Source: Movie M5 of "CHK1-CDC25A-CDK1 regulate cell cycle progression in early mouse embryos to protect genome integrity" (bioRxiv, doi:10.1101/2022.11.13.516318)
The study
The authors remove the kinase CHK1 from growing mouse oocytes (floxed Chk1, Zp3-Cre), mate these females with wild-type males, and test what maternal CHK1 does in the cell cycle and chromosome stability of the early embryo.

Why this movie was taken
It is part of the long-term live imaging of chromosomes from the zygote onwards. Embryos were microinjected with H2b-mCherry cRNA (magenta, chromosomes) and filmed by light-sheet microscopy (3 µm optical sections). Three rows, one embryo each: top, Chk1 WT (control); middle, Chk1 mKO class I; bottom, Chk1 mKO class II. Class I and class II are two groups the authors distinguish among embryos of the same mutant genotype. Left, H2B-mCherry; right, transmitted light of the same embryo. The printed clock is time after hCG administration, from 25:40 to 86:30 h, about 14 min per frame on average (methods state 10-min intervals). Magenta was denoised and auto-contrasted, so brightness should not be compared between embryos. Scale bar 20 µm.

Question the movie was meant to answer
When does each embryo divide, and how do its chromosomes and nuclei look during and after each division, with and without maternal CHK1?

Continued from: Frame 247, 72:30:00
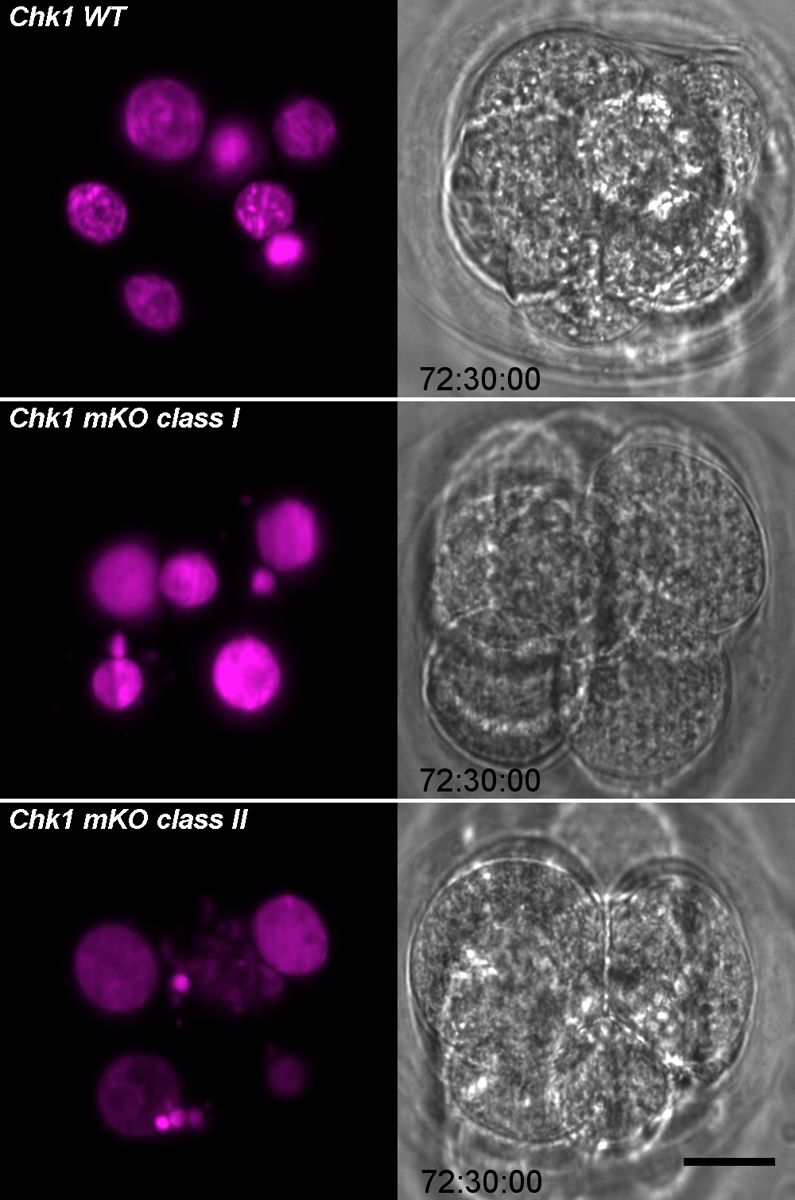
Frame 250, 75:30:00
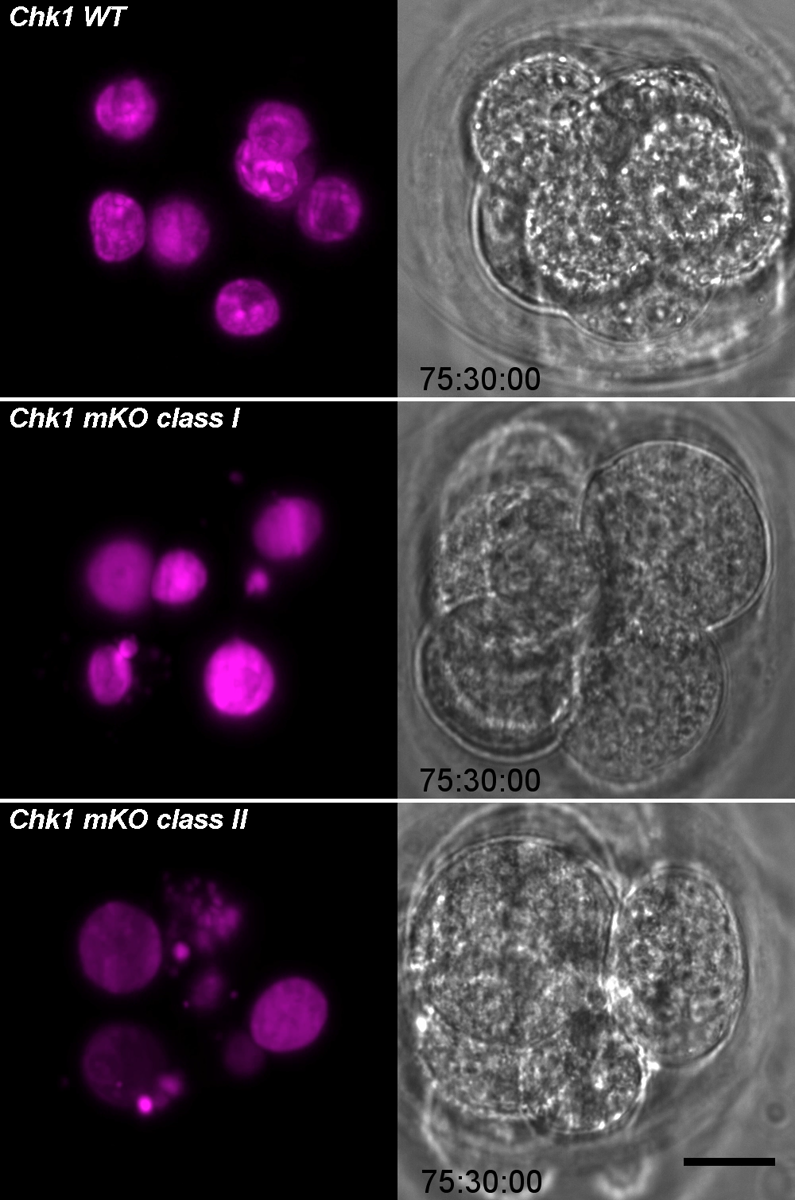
The control completes its third division as the last four-cell blastomere enters mitosis. Its large nucleus is still interphase-like at 73:30, its chromosomes form a shaggy, bar-shaped plate at 74:30, and by 75:30 it has left mitosis. Seven nuclei are clear, with a probable eighth dimly behind an overlapping pair, so the embryo is very likely at eight cells. No laggard or micronucleus is resolved. Its blastomeres thus spread this round over roughly four hours, yet each divided cleanly. The cells remain rounded, so compaction is not evident.

In class II, the scattered chromatin stays dispersed for about four hours, as a wavy string and diffuse patches at 73:30 and as a granular cluster with separate bodies at 75:30. No smooth nucleus re-forms. A prolonged, disordered mitosis would fit, since one cell of this embryo earlier stayed condensed for nearly five hours; a shattered nucleus or degeneration could look similar. The small dim nucleus persists.

Class I does not divide. One daughter of the bridged division narrows from round to oval, with its micronucleus alongside and faint specks nearby, perhaps nuclear deformation or early deterioration. The three undivided cells have now spent about 37 hours in interphase, making arrest likely for them.

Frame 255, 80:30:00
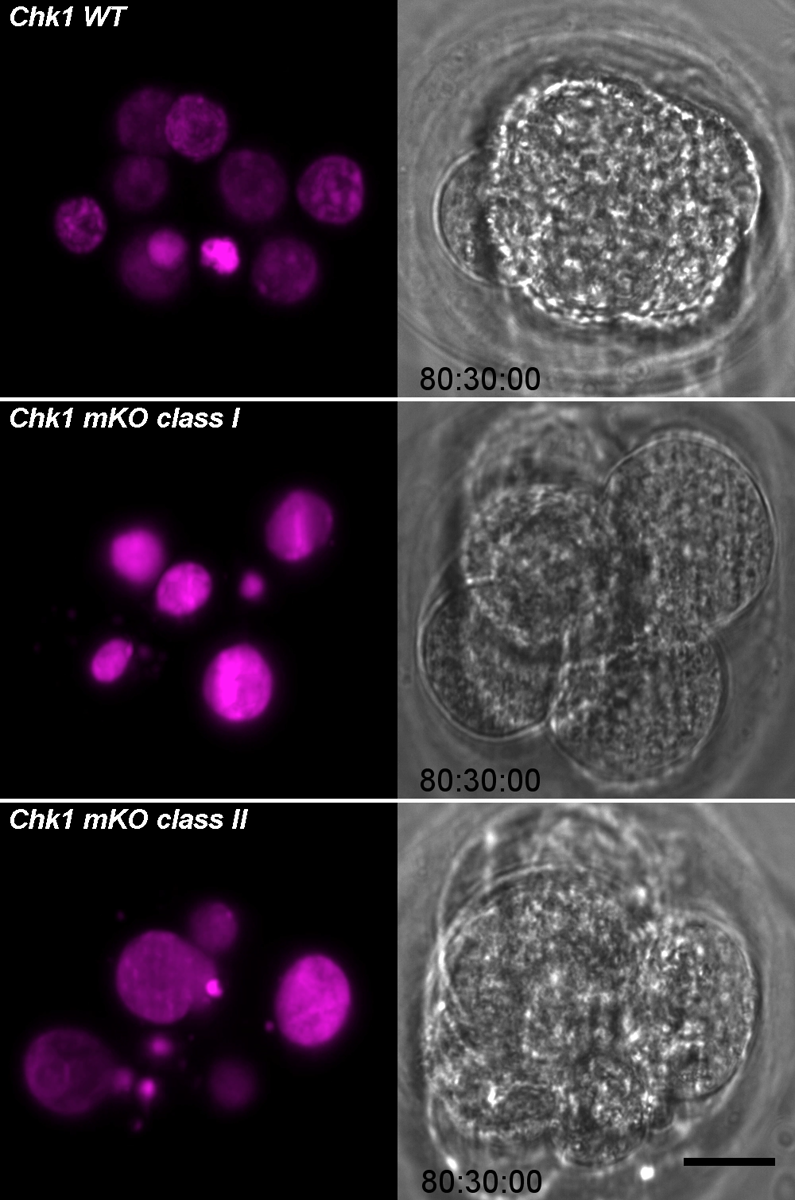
The control embryo compacts, then begins its fourth round of division. Its rounded blastomeres flatten together from 76:30, and by 77:30–78:30 the embryo has a nearly smooth outline, as E-cadherin adhesion and cortical contractility are known to produce. By 79:30 one cell has yielded two compact chromatin sets while another condenses its chromosomes; by 80:30 the second also has two. I count ten sets, without a resolved laggard. One cell bulges from the compacted mass, probably a daughter that rounded for mitosis.

In class II, the scattered chromatin draws into several masses by 76:30, and at 77:30 two smooth nuclei of unequal size, about 13 and 9 µm, lie where they were gathering, with smaller bodies nearby. It has therefore rebuilt nuclei, probably on leaving a long, faulty mitosis, although the embryo's movement complicates tracking. By 80:30 one remains clear and the other probably overlaps a large undivided nucleus, whose outline seems to taper. The nucleus with the micronucleus cluster also tapers toward its chromatin bodies and shows a ring around a probable nucleolus.

Class I does not divide. Its oval nucleus shrinks further and the attached micronucleus is no longer distinct; another nucleus becomes smaller and brighter, possibly early deterioration or a depth change.

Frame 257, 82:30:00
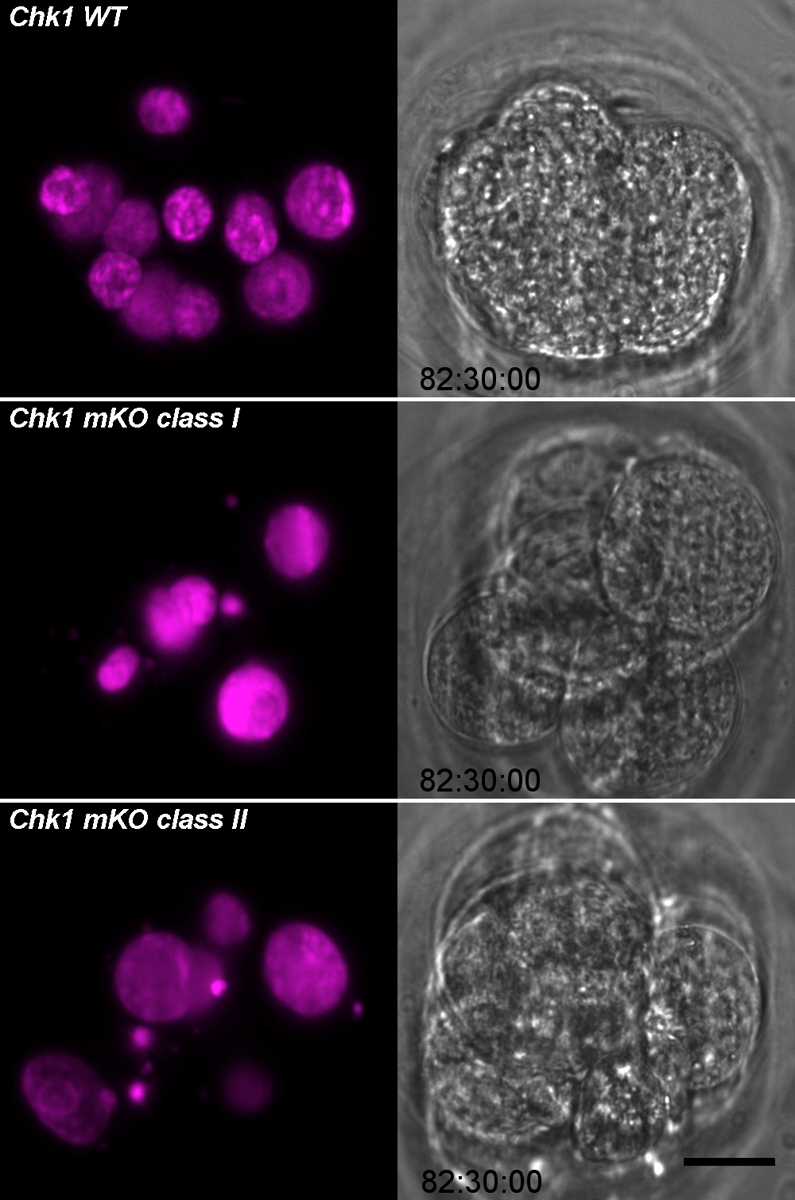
The control embryo carries on its fourth division round, while neither mutant divides. One control cell has loosely clustered condensed chromosomes at 81:30, probably prometaphase, and two compact sets elsewhere are probably another cell's new daughters. By 82:30 no condensed chromosomes remain. I count at least eleven nuclei, probably twelve with one overlapping pair, and no resolved micronucleus. The newest nuclei are about 10–11 µm, against 15–16 µm in undivided cells. The outline becomes lobed again, probably because cells rounded to divide, and no blastocoel is visible.

In class I, one undivided nucleus shifts away and draws out a thin tail toward a daughter of the bridged division at 81:30; by 82:30 the two overlap and the tail is gone. That daughter descends from the nucleus which sent a thread toward this one at about 50:00, so a residual chromatin link pulled taut as the cells moved is a good explanation, though cytoskeletal deformation could also do it.

Class II nuclei deform without condensing: the one with the rimmed body, probably a nucleolus, turns oval. The apparent taper of the large one resolves into a second, dimmer nucleus behind it, probably one of the two rebuilt earlier. The chromatin bodies persist outside.

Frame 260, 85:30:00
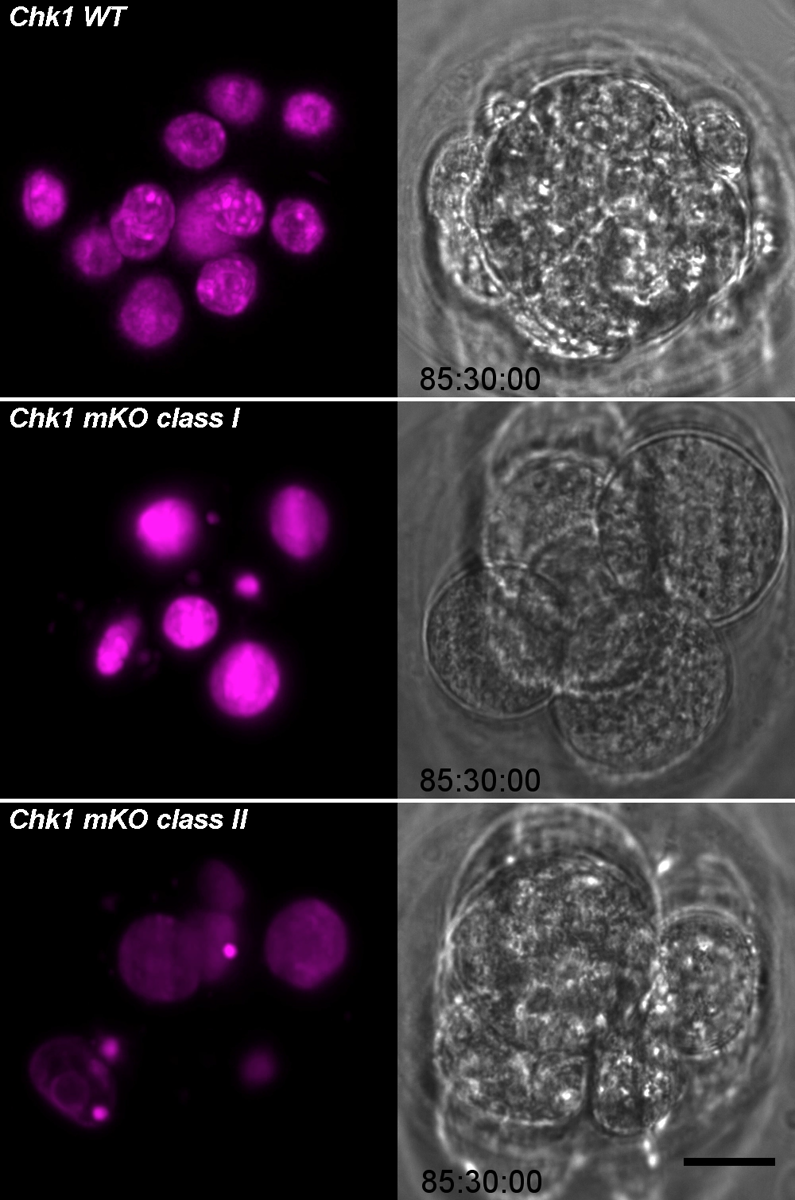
The control embryo continues its fourth division round, with its blastomeres still out of step, while neither mutant divides. One control cell has condensed chromosomes with projecting arms at 83:30. At 84:30 two compact sets lie where it divided, while another cell holds a ragged condensed cluster, and by 85:30 all visible chromatin is back in interphase nuclei. I count twelve chromatin groups at 83:30 and expect about fourteen cells now, though overlap leaves only eleven or twelve resolved. No laggard or micronucleus is evident. The main mass rounds up again with small cells bulging from it, probably recent daughters not yet flattened. No blastocoel is visible.

In class I, the two overlapping nuclei move about 22 µm apart with no thread visible between them, so any residual chromatin link has broken or is too thin to see. The oval nucleus becomes narrower and constricted, probably deteriorating.

In class II, the rimmed oval nucleus has not divided for about 32 hours and the large nucleus beside the dimmer one probably for about 26, suggesting arrest. The chromatin bodies stay much brighter than nearby nuclei, probably compacted micronuclei, and now abut the oval nucleus, whose H2B concentrates at its rim and around its probable nucleolus.

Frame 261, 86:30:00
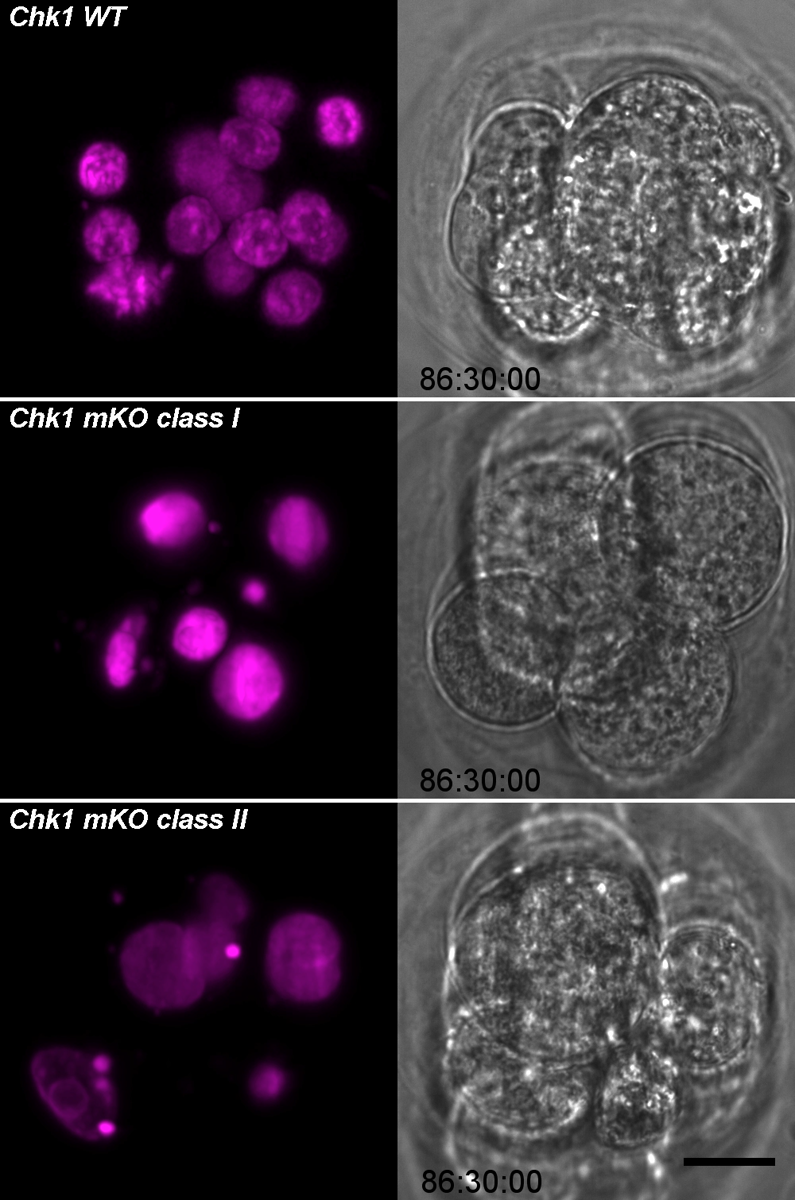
The control embryo is still cycling as the movie ends: one more cell enters its fourth division, with shaggy, condensed chromosomes whose arms project outward, probably prometaphase. I count thirteen interphase nuclei besides this cluster, which supports the fourteen cells I expected. A faint speck near one nucleus could be a small fragment or polar-body DNA. The outline becomes strongly lobed near the dividing cell, probably because mitotic rounding loosens the compacted surface. No blastocoel is visible.

Neither mutant divides. In class I, the three undivided cells have spent about 48 hours in interphase, and the deteriorating oval nucleus now has a bright body and a dimmer extension. In class II, the oval nucleus keeps its H2B-rich rim, with three chromatin bodies beside it.

Both mutants thus divided early once, then missegregated chromosomes and stalled, but at different times: class I after a premature second mitosis, class II after a near-normal two-cell interphase. Maternal CHK1 therefore probably protects more than mitotic timing, though one embryo per group cannot prove it.

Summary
After fertilization, the mouse zygote replicates two separate pronuclei, then CDK1 drives cleavage without growth. In other cells CHK1 restrains CDK1 until DNA is replicated and repaired. Both mutant zygotes had condensed, released chromosomes by 28:30–28:40 and separated them at 30:00; the control did so by 29:20 and at 31:00. All three first divisions looked clean.

The control then spent about 24 hours at two cells, divided by 56:30, reached about eight cells by 75:30, compacted by 77:30–78:30 and was in its fourth division round at 86:30, without a convincing micronucleus.

Class I entered its second mitosis by 35:20, only 5.5 hours after the first, and left trailing chromatin, two micronuclei and a thread between sister nuclei still visible at 49:00–52:20. Three of its four cells never divided again; the fourth formed a chromatin bridge at 66:30. Class II waited until 51:40, then its two cells divided out of step, one held in mitosis for nearly five hours. Both scattered chromatin, and later division was also faulty. Lost CHK1 probably let damaged or under-replicated DNA reach mitosis, though this movie cannot show DNA damage.

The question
The movie answers this partly. For these embryos, division times and the main nuclear outcomes are clear: early first mitosis in both mutants (28:30–31:00), premature second mitosis in class I (35:10–38:00), near-normal timing but slow mitosis and poor segregation in class II (51:40–61:30), and orderly control divisions (55:40–56:30, 70:30–75:30). Chromatin outside nuclei at 59:50, 72:30 and 86:30 shows lasting mutant defects. Overlapping nuclei, 3 µm sections and hourly frames after 65:30 leave some host cells, small laggards and class II lineages after 70:30 uncertain. The chromatin scattered from 71:30 to 76:30 is either a long faulty mitosis of another cell or a daughter that failed to reassemble. One embryo per group cannot establish how often each outcome occurs, and H2B cannot show why segregation failed or whether embryonic CHK1 separates the classes.

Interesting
1. Class II nuclei notched and lobed during two-cell interphase (38:00–47:10), then rounded before mitosis. This could reflect a soft lamina, cytoskeletal force or abnormal chromatin. The reversal is clear, the cause unknown. Test: lamin and actin imaging, brief cytoskeletal inhibition, more embryos.

2. One class I cell divided after about 26 hours in interphase while three neighbours did not. It was the cell whose nucleus had sent a thread toward its sister, and its own division bridged; its sister drew a tail toward one of its daughters at 81:30. An unresolved bridge may have passed from one division to the next, or the cell may simply have escaped a damage checkpoint. I am confident of the difference and the early thread, less of a lasting link. Test: finer sections, γH2AX, BAF and p21 staining, single-cell sequencing, and ATR, ATM or WEE1 inhibition.

3. One class II nucleus concentrated H2B at its rim and around a probable nucleolus (72:30, clearer at 86:30), while adjacent chromatin bodies stayed brighter than it. The nucleus may be depleted of chromatin or deteriorating, and the bodies may be compacted micronuclei. Confidence is moderate for the pattern, low for its meaning. Test: DNA, lamin B1 and nucleolar staining, nuclear-import reporters, EU labelling and viability dyes.

